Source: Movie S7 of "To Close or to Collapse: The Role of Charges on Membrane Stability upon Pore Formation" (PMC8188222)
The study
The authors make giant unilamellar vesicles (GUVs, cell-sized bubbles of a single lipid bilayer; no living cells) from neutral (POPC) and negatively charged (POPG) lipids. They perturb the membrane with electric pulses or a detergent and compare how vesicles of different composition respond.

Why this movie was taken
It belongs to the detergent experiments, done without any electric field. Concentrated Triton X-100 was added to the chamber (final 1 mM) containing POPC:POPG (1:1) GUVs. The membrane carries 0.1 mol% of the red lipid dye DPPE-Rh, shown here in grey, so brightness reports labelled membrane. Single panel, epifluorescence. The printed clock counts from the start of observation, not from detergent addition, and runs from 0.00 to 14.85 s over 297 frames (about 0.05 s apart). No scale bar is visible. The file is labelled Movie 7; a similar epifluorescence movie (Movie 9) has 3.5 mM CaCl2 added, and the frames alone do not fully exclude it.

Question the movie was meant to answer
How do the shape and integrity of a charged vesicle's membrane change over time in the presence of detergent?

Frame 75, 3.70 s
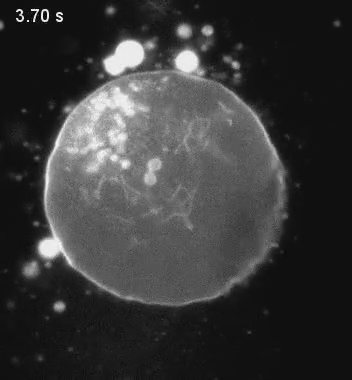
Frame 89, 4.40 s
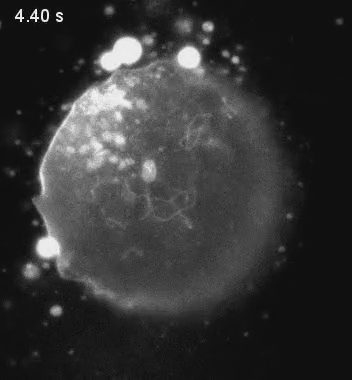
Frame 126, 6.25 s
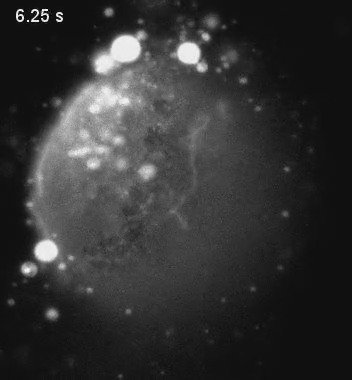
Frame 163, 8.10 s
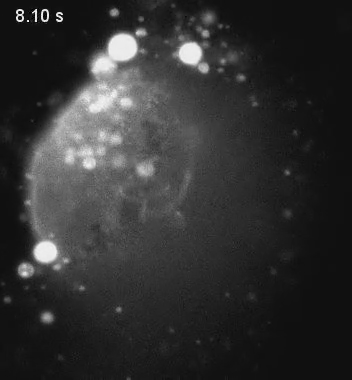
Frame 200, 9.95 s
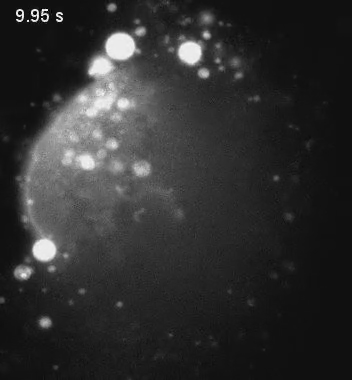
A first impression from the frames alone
Two-stage failure: one fast, clean retraction, then a slow lace-like perforation of the remaining sheet. The frames show a single dark zone sweeping across the face from 3.70 to about 4.15 s. From about 4.7 to 5.0 s many small irregular dark patches appear in the remaining sheet, and by about 8 s they have become fewer and broader. An ordinary GUV pore is one round hole driven by tension, so many ragged gaps that persist for seconds in a membrane that can no longer hold pressure need another cause. Inference: edge tension may be so low from PG plus Triton that holes are nearly free. Alternatively, the lower sheet may be pinned to the glass and tear between pinning points, as in the irregular or fractal ruptures known for surface-supported bilayers. The two readings differ: the first is about membrane charge, the second about adhesion.

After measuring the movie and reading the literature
Burst vesicle's leftover membrane turns patchy, then fades
In one charged lipid bubble bursting in detergent, the membrane left behind turned mottled almost as soon as the fast burst wave had passed and stayed so for about three to four seconds, but most dark spots are too shallow to be shown as true holes and may be gaps in a mesh of membrane tubes.

A lipid vesicle rich in negatively charged PG bursts in Triton X-100. The first reader saw a fast clean retraction followed by a slow lace-like perforation. In this one vesicle the fast sweep and the later mottling are both real. That the mottling is perforation is not established, and the tests that could show it mostly went against it.

The sweep is a smooth dark front that crosses the lower face in about 0.6 s, slows, and stops at about 4.3 s. It removes about a third of the signal. Mottling then grows without a clear pause: dark contrast in a tube-free box starts to deepen as the sweep settles and is three to four times deeper half a second later, while a control box on the right, crossed by the same front, stays flat. The pattern persists and starts before a focus shift at frames 102-110. Patches become fewer but not broader; their total area halves.

Are they holes? Only 3 of 61 patch detections reach 80% of the local loss in the first sweep; typical patches reach about half or less. Blur could hide complete holes, so this does not exclude them. Mean fluorescence stays steady while bright and dark excursions both grow, so membrane is mainly rearranged. Tubulation, folding and hole opening would all do that.

I favour gathering into tubules with thin gaps between (about even odds), because other vesicles of this lipid end as a tubule mesh in Triton and leave strands and gaps behind the rim after a pulse. Tubes are not resolved within this band, and the pulse-induced wake is streaked where this one is isotropic. The patches show no clear preference for the edge of the surviving fragment, contrary to my first reading. Low edge tension was not measured here. Pinning was tested only by motion, and the pattern is no more stationary than the debris. Known pinned fractal ruptures come from supported double bilayers.

The paper prints this vesicle in Fig. 5C, but its panels jump from 600 ms to 6 s and skip the mottled interval. It reports bursting, tubes and later solubilization, so what remains new is an undescribed intermediate in one vesicle. No other calcium-free epifluorescence detergent burst was available. The calcium and long-pore movies show no lace, but neither bursts, so they cannot separate charge from bursting. Confocal stacks or TIRF during this interval, with neutral vesicles alongside, would decide.

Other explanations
(1) True multiple perforation with near-zero edge tension from PG plus Triton: about 20%. For: persistent irregular patches, a few detections (3 of 61) as deep as the first-sweep loss; PG lowers edge tension and charged vesicles are already leaky before bursting in the paper. Against: 58 of 61 are shallower; total area shrinks instead of growing. Edge tension was not measured here and no neutral vesicle was filmed this way. 
(2) Sheet pinned to glass or debris and tearing between pins: about 10%. For: pattern nearly stationary. Against: nearby debris moves as little, so the test is inconclusive; no frame shows glass contact; in the supported-bilayer model fractal edges need a non-zero shear modulus. 
(3) Folds, or the slackened sheet settling through the focal plane, seen in projection: about 19%. For: single-plane epifluorescence, partial depth, contour becoming blurred, right control texture falling as it leaves focus. Against: patches begin before the focus shift. 
(4) Compression, noise or bleaching: about 1%. Against: persistence, flat pre-burst measure and flat control box.

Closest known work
PMC8188222 (source, opened): same vesicle and nearest result; reports burst, tubulation and later solubilization. What is left as new is only the description of the mottled intermediate in one vesicle. PMC5102442 (opened at passages): floral and fractal ruptures of the upper sheet of supported double bilayers, governed by pinning and shear modulus; irregular multiple openings as here, but a spreading bilayer on a support and no detergent. PMC10919074 (opened at passages): charge asymmetry, bursting and low edge tension; no detergent lace in the passages read. Not opened, abstract only: PMC8219408 (peptide-induced fractal ruptures of one leaflet), PMC6081385 (inward nanotubes in charged electroformed GUVs), PMC8775805 (Triton on supported bilayers). Six searches (25-27, 33, 34, 38) found no paper on lace-like break-up of a burst vesicle's residue; they reach only open-access titles and abstracts.

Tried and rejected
A pause between stages: withdrawn, contrast rises from f88-89 as the sweep settles. Patches as the edge of the surviving fragment: not supported. Patches as clear holes: 3 of 61 reach 80% of first-sweep loss. Coarsening into broader patches: not supported. Focus shift as the cause: rejected, follows onset. Duplicate frames: none. Motion relative to debris as a pinning test: inconclusive. S2 wake texture: first measure unusable; the repeat gives a weak rise in one upper-right box (sd 1.03 to about 1.85) but none in the lower box, and the 'empty corner' control was contaminated by signal, so S2 stays a comparison by eye.

